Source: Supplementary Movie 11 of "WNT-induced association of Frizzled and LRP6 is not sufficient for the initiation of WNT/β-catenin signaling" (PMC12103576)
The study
The authors use energy-transfer assays, signalling readouts and single-molecule microscopy to examine how FZD5 and its co-receptor LRP6 behave with and without different WNT proteins.

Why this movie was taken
It is a reference recording without FZD5 and without WNT. A live, untreated CHO-K1 cell transiently expresses, at low density, the SNAP-tagged β2-adrenergic receptor (magenta, SNAP SiR-647 dye), an unrelated membrane receptor, and Halo-tagged LRP6 (green, Halo R110 dye). The pair is used to estimate how often and for how long two receptors overlap by chance. Spots of the two colours that overlap appear white. Single merged panel, TIRF microscopy (cell membrane near the coverslip), 37 °C. Images were acquired every 33 ms and playback is described as real time; the file has 100 frames and no printed clock. Scale bar 10 µm.

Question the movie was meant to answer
How do individual β2-adrenergic receptor and LRP6 molecules move in the membrane, and how often and for how long do they overlap?

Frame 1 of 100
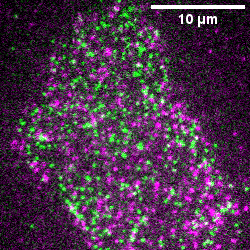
The basal membrane of this CHO-K1 cell carries two receptors with no known shared task. The β2-adrenergic receptor is a seven-helix receptor that couples adrenaline to G proteins; LRP6 crosses the membrane once and, when WNT bridges it to a Frizzled, helps stabilise β-catenin. Here there is no added WNT or FZD5, so nothing should deliberately bring this pair together. Membrane proteins normally wander by thermal diffusion, slowed by the cortical actin mesh, crowding and clathrin-coated pits. The experiment asks how often, and for how long, such wandering alone makes two receptors coincide.

At this moment both receptors are scattered as hundreds of discrete spots across the cell's footprint, mostly separate and intermingled, without large shared domains. Some LRP6 and β2-adrenergic receptor spots are larger and brighter than their neighbours, probably several molecules closer than the resolution limit, or receptors gathered in pits or vesicles. A minority of spots overlap, many in crowded patches near the cell margin, where folded membrane may pack more receptors into the TIRF field. Overlap within a few hundred nanometres is far from molecular contact, and one frame cannot tell a passing encounter from binding; persistence and joint movement must decide.

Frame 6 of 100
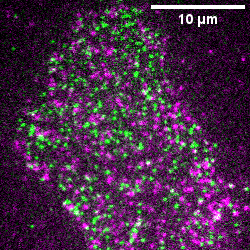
Over about 165 ms, the two receptors are mostly shuffling past each other by what looks like lateral diffusion. Many spots of both kinds have changed neighbours, but the cell's footprint and the overall receptor distribution stay the same. With membrane-protein diffusion near 0.1 µm²/s, a typical value from other work, a receptor would move roughly a quarter of a micrometre in this time, enough to make or break an overlap.

Mobility is uneven. A bright LRP6 spot in the central membrane barely moves, probably a cluster or molecules held in a pit or by the cortex. Near the middle of the lower half, another nearly stationary LRP6 spot gains β2-adrenergic receptor signal and is still overlapped about 100 ms later. A second, nearby overlap lasts similarly. Such brief persistence does not show binding: a slow receptor can linger beside another slow one by chance. Overlap also remains in the crowded margin patches, where local density favours coincidence.

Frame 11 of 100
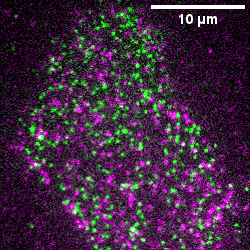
The two receptors keep meeting and parting, and some overlaps are now seen to end. The nearly stationary LRP6 spot near the middle of the lower half keeps its β2-adrenergic receptor signal for most of these 165 ms, then becomes mostly LRP6 alone with β2-adrenergic receptor signal beside it. The second nearby overlap is lost sooner, while its LRP6 spot stays. Separation fits passing coincidence, although one fluorophore blinking or bleaching could also end an overlap.

Nearer the cell's midline, another slow LRP6 spot gains β2-adrenergic receptor signal over the last 70-100 ms. Two overlaps inside the flank remain in almost the same place, with centres mostly within 0.2 µm. Slow receptors probably linger together in confining membrane, lengthening unspecific overlaps without binding. The bright left-margin patch is different: its LRP6 stays put while β2-adrenergic receptors shift around it, about 0.4 µm away, so only the blurred edges of the spots coincide. By contrast, a dense β2-adrenergic receptor patch near the flank loosens into separate spots within about 100 ms, so it was probably a transient crowd of mobile receptors.

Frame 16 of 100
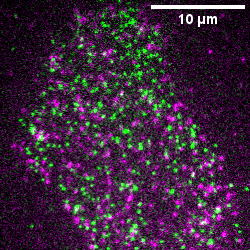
The receptors keep exchanging partners, and the flank overlaps that looked durable now mostly end. About 70-100 ms into this interval, one leaves LRP6 behind without clear β2-adrenergic receptor signal; the other weakens until mainly β2-adrenergic receptor remains. Partners thus drop out independently, as expected for coincidence, although blinking or bleaching remains possible. Lower along the flank, an LRP6 spot that has hardly moved becomes strongly overlapped over the last 70 ms or so.

At the left margin both receptors still crowd one patch, but the centres of their main spots lie about 0.4 µm apart, so they are neighbours rather than a coincident pair. Another overlap recurs in the crowded lower flank, where density and slow movement probably prolong chance encounters. Near the middle of the lower half, a slow β2-adrenergic receptor patch sits about 1 µm from a row of slow LRP6 spots without merging, so slowing alone does not gather the receptors together. Some immobile spots could be dye stuck to glass, since a few equally fixed spots lie outside the cell.

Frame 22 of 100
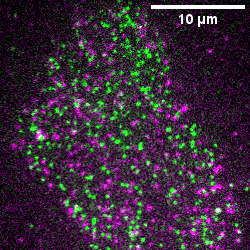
Chance meetings now show a wide range of lifetimes, and the β2-adrenergic receptor is the more mobile partner: over the first 0.65 s it diffuses at about 0.17 µm²/s, LRP6 at about 0.08 µm²/s. On one slow LRP6 spot inside the flank, β2-adrenergic receptor signal appears about 130 ms into this 200 ms interval, weakens within a frame or two and lies about 0.4 µm away by the end, while LRP6 stays put. A strong overlap nearer the flank edge fades to mainly LRP6 within about 100 ms. These times fit a mobile receptor crossing a slower one, with blinking still possible.

A brighter overlap in the lower flank lasts throughout and hardly moves, its centres coinciding over the last 130 ms. Shared confinement, perhaps in a pit or vesicle, could hold both receptors without direct binding. Just below it, a crowded patch breaks into largely separate LRP6 and β2-adrenergic receptor spots in the second half. The left-margin patch still shows the two receptors side by side.

The slow β2-adrenergic receptor patch near the cell's midline also disperses, while the neighbouring LRP6 row largely remains, so that patch was only a temporary gathering.

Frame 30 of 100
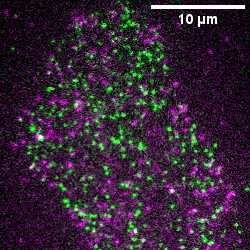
Random mixing keeps renewing the encounters, and one overlap that had looked stable now ends. The bright overlap in the lower flank holds for the first frame or so, then turns mostly to LRP6 within about 70 ms, and separate LRP6 spots line up there by the end. My suggestion that both receptors were held together in a pit or vesicle is therefore weakened, although bleaching or blinking of the β2-adrenergic receptor dye would look the same.

The reverse happens on the slow LRP6 spot between the midline and lower flank that had just lost its partner: β2-adrenergic receptor signal, which had stayed within about 0.4 µm, comes back alongside, overlaps strongly over the last 100 ms and remains. A receptor wandering locally can thus meet the same slow LRP6 repeatedly.

Several bright LRP6 spots and a short LRP6 column near the flank hardly move while their β2-adrenergic receptor neighbours change, so slow LRP6 does not retain the other receptor. In the left-margin patch, now followed for almost 1 s, the two receptors are both nearly fixed but sit 0.3-0.4 µm apart, probably held separately in the same crowded membrane.

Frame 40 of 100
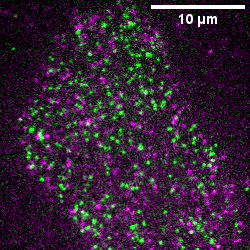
The receptors continue to coincide and separate, and the overlap that formed between the midline and lower flank did not last. Over this 330 ms its β2-adrenergic receptor signal is already much weaker after about 70 ms, then reappears beside or partly over the LRP6 spot, and by the end mainly LRP6 remains, almost where it was. A mobile receptor lingering near a slow one, or a second one arriving, would produce this, though dye blinking could too. A slow LRP6 spot in the flank likewise loses and regains overlap.

A longer encounter begins toward the lower end of the cell, inside the flank: an LRP6 molecule drifts onto a slow β2-adrenergic receptor, and from about 70-100 ms in their centres stay within about 0.1 µm. Two slowed receptors probably share one small membrane patch.

The LRP6 row in the lower flank holds for about 130-200 ms, draws together into one bright spot near 270 ms and is reduced to faint separate spots by the end, so LRP6 also crowds only briefly with itself. The large LRP6 spot in the central membrane stays put without lasting β2-adrenergic receptor signal. The left-margin receptors remain side by side.

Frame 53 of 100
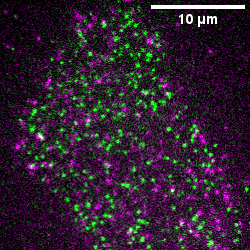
Chance encounters keep turning over, and a long-lived LRP6 assembly is now partly lost. The large LRP6 spot in the central membrane holds its place and brightness for about 330 ms, then loses its main part within a single frame, leaving a dimmer LRP6 spot about 0.3 µm away. At least two LRP6 molecules or small groups therefore sat there side by side. So abrupt a loss fits dye bleaching or blinking better than slow dispersal; rapid departure from the TIRF field is possible, so this is not evidence of endocytosis.

On the slow LRP6 spot between the midline and lower flank, β2-adrenergic receptor signal returns by about 230 ms and stays, at varying strength, to the end. Repeated overlap here suggests a site where mobile receptors often pause, or one trapped receptor whose dye blinks; neither requires binding.

Two flank overlaps are shorter: both are strong about 230-300 ms in, then weaken or separate over the next 70-130 ms. The pair toward the lower end of the cell instead stays mostly within 0.2 µm throughout and has now lasted about 0.75 s, so an unrelated pair can co-reside much longer than typical encounters.

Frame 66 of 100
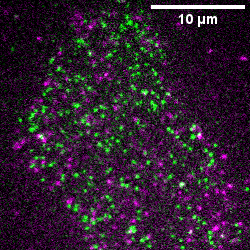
Chance encounters still form and dissolve, some repeatedly at the same slow LRP6 molecules. On the slow LRP6 spot between the midline and lower flank, the overlap fades within about 70 ms; LRP6 stays for roughly another 230 ms before disappearing. The receptors again drop out separately, by dispersal or bleaching.

At the flank, a small group of LRP6 spots stays largely in place while β2-adrenergic receptor signal overlaps it strongly for the first 130-200 ms, lies mainly beside it in the next 100 ms, then overlaps again at the end. A receptor wandering within the same confined membrane, or a replacement, could do this without binding. Further inside, a β2-adrenergic receptor lies about 0.4 µm from LRP6 some 70 ms before the end, while a second LRP6 spot also draws near; all then coincide as one bright spot, so this probably began as a diffusive collision of at least three molecules. Its lifetime is still unknown.

The pair toward the lower end of the cell remains mostly within 0.2 µm and reaches about 1.2 s, so chance can yield a rare, long co-residence. At the left margin the receptors stay close neighbours.

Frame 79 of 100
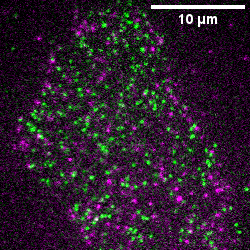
The collision inside the flank now ends, but not by the receptors visibly diffusing apart. The β2-adrenergic receptor stays with one LRP6 spot, almost in place, for about 330 ms of this interval, roughly 0.4 s in all. The second LRP6 spot separates after about 165 ms. The partnered LRP6 then vanishes between two frames, at nearly full brightness, while the β2-adrenergic receptor remains and moves off by about 0.4 µm over the last 100 ms. Bleaching, blinking or loss from the TIRF field fits this better than separation, so 0.4 s is only a minimum lifetime.

The flank group behaves alike: β2-adrenergic receptor signal lies on its outer LRP6 spot for about 70 ms, then that LRP6 signal disappears and the receptor stays, while other LRP6 spots there hold position. Nearby, an LRP6 column gains β2-adrenergic receptor signal about 230-300 ms in and has largely lost it by 365 ms.

The pair toward the lower end of the cell, now about 1.6 s old, mostly stays within 0.2 µm but briefly reaches about 0.3 µm. Such wavering suggests two receptors jostling in one small patch. The left-margin receptors remain side by side.

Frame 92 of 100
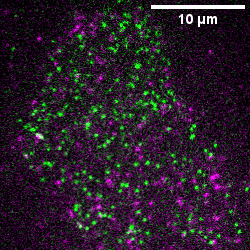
Long co-residence and fleeting contact occur side by side, and the longest true overlap now ends. Toward the lower end of the cell, the paired LRP6 and β2-adrenergic receptor drift about 0.3 µm apart, meet again, then lose all β2-adrenergic receptor signal between two frames about 270 ms in, while LRP6 stays. The pair lasted about 1.9 s; its abrupt end fits bleaching or blinking, so that is a minimum.

Among slow LRP6 spots near the midline, β2-adrenergic receptor signal overlaps about 300 ms in and is largely lost within another 70 ms, while LRP6 stays. Between there and the flank, a newly seen LRP6 spot has β2-adrenergic receptors passing about 0.5 µm away, then continues alone. In the central membrane, LRP6 signal returns abruptly about 230 ms in, within 0.1 µm of the remnant last seen there, and stays fixed: a dye recovering from a dark state, or another LRP6 arriving at a retaining site.

The flank LRP6 group loses members between about 200 and 300 ms, by dispersal or bleaching, and β2-adrenergic receptors crowd further down that margin in the last 70 ms. No bright LRP6 joins that crowd, so one receptor's gathering need not recruit the other.

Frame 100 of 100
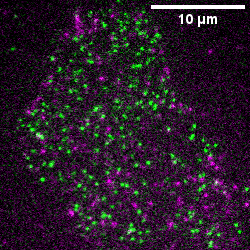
The receptors end the recording still mixing by chance. The β2-adrenergic receptor crowd at the flank margin loosens within about 100 ms, so it was transient, and by the end its receptors form a looser string further up the same margin. Just below, LRP6 and β2-adrenergic receptors first overlap about 165 ms in, and overlap is still seen nearby at the end. Crowded or folded marginal membrane probably raises such encounters.

Inside the flank, faint β2-adrenergic receptor signal comes and goes over a nearly fixed LRP6 spot about 70 ms in and again over the last 100 ms, while the slow LRP6 pair beside the edge gains none. Slow LRP6 is therefore not enough to capture the other receptor.

In the left-margin patch β2-adrenergic receptor signal dims in the last frame or so, leaving mainly LRP6. The two have been neighbours there for virtually the whole 3.3 s, yet with main centres about 0.3 µm apart, too far for one receptor complex. Most followed overlaps lasted tens to hundreds of milliseconds; a specific FZD5-LRP6 interaction would have to exceed this background, including its rare overlaps of a second or more.

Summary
Β2-adrenergic receptors and LRP6 share this membrane but, without FZD5 or added WNT, have no known reason to pair. Thermal motion, probably slowed locally by the actin cortex, pits or crowding, brings them together and apart. Over 3.3 s the cell's footprint hardly changes while local neighbours turn over continually.

Within 0.2 s, many receptors had moved while some LRP6 spots stayed put. Between about 0.3 and 1.3 s, flank overlaps formed, ended and sometimes recurred on slow LRP6. At about 1.65 s the large central LRP6 spot lost its main part in a single frame, and LRP6 signal returned there at about 2.8 s. A β2-adrenergic receptor met LRP6 near 2.1 s and stayed for at least 0.4 s, until that LRP6 signal vanished. One pair toward the lower end of the cell overlapped for about 1.9 s, from about 1.0 to 2.8 s. Receptor crowds formed and loosened. Detected β2-adrenergic receptor spots fell from about 210 to 60, and LRP6 spots from about 280 to 190, probably mostly through bleaching, so later encounters are undercounted and lifetimes cut short.

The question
For this cell the movie answers it. The β2-adrenergic receptor diffuses at about 0.16 µm²/s and LRP6 at about 0.08 µm²/s. Over half a second, about 40% of LRP6 spots followed that long, but only about 16% of β2-adrenergic receptor spots, stay nearly fixed. On average 3.9% of LRP6 spots have a β2-adrenergic receptor within about 0.2 µm. Displacing one receptor's positions by about 1 µm gives 3.5 ± 0.4%, so overlap is at chance level. Overlaps last about 75 ms on average, nine in ten for 165 ms or less, again as in the displaced maps (about 70 ms). One overlap lasting over 0.65 s was seen, and about one is expected by chance. The same count in the authors' two WNT-3A recordings of FZD5 and LRP6 gives 27% and 47% against 2-3% by chance, so it can detect real pairing. These are single cells, and bleaching shortens every lifetime.

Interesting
Some LRP6 spots stay nearly fixed without FZD5 or added WNT, including a pair in the lower central membrane seen almost throughout. LRP6 may be held in pits or by the cortex. I am fairly sure of the immobility, but not its cause; adsorbed dye is possible, since fixed spots also lie outside the cell. Clathrin imaging, actin disruption and dye-only cells would test this.

The left-margin patch looks like one lasting overlap but is two nearly fixed neighbours with main centres about 0.3 µm apart, whose blurred images merge. Crowded or folded membrane could hold both. Counting white spots by eye would therefore overestimate co-residence; localising each spot avoids this, and a membrane marker would show the fold.

β2-adrenergic receptors repeatedly gather along the margin, including the upper tip, without equal LRP6 enrichment: in the outer 2 µm their number relative to LRP6 is about a quarter higher than deep inside. Curved or protruding membrane might favour this receptor. I am only tentatively confident; comparing its density with a membrane dye and swapping the fluorophores would test it.

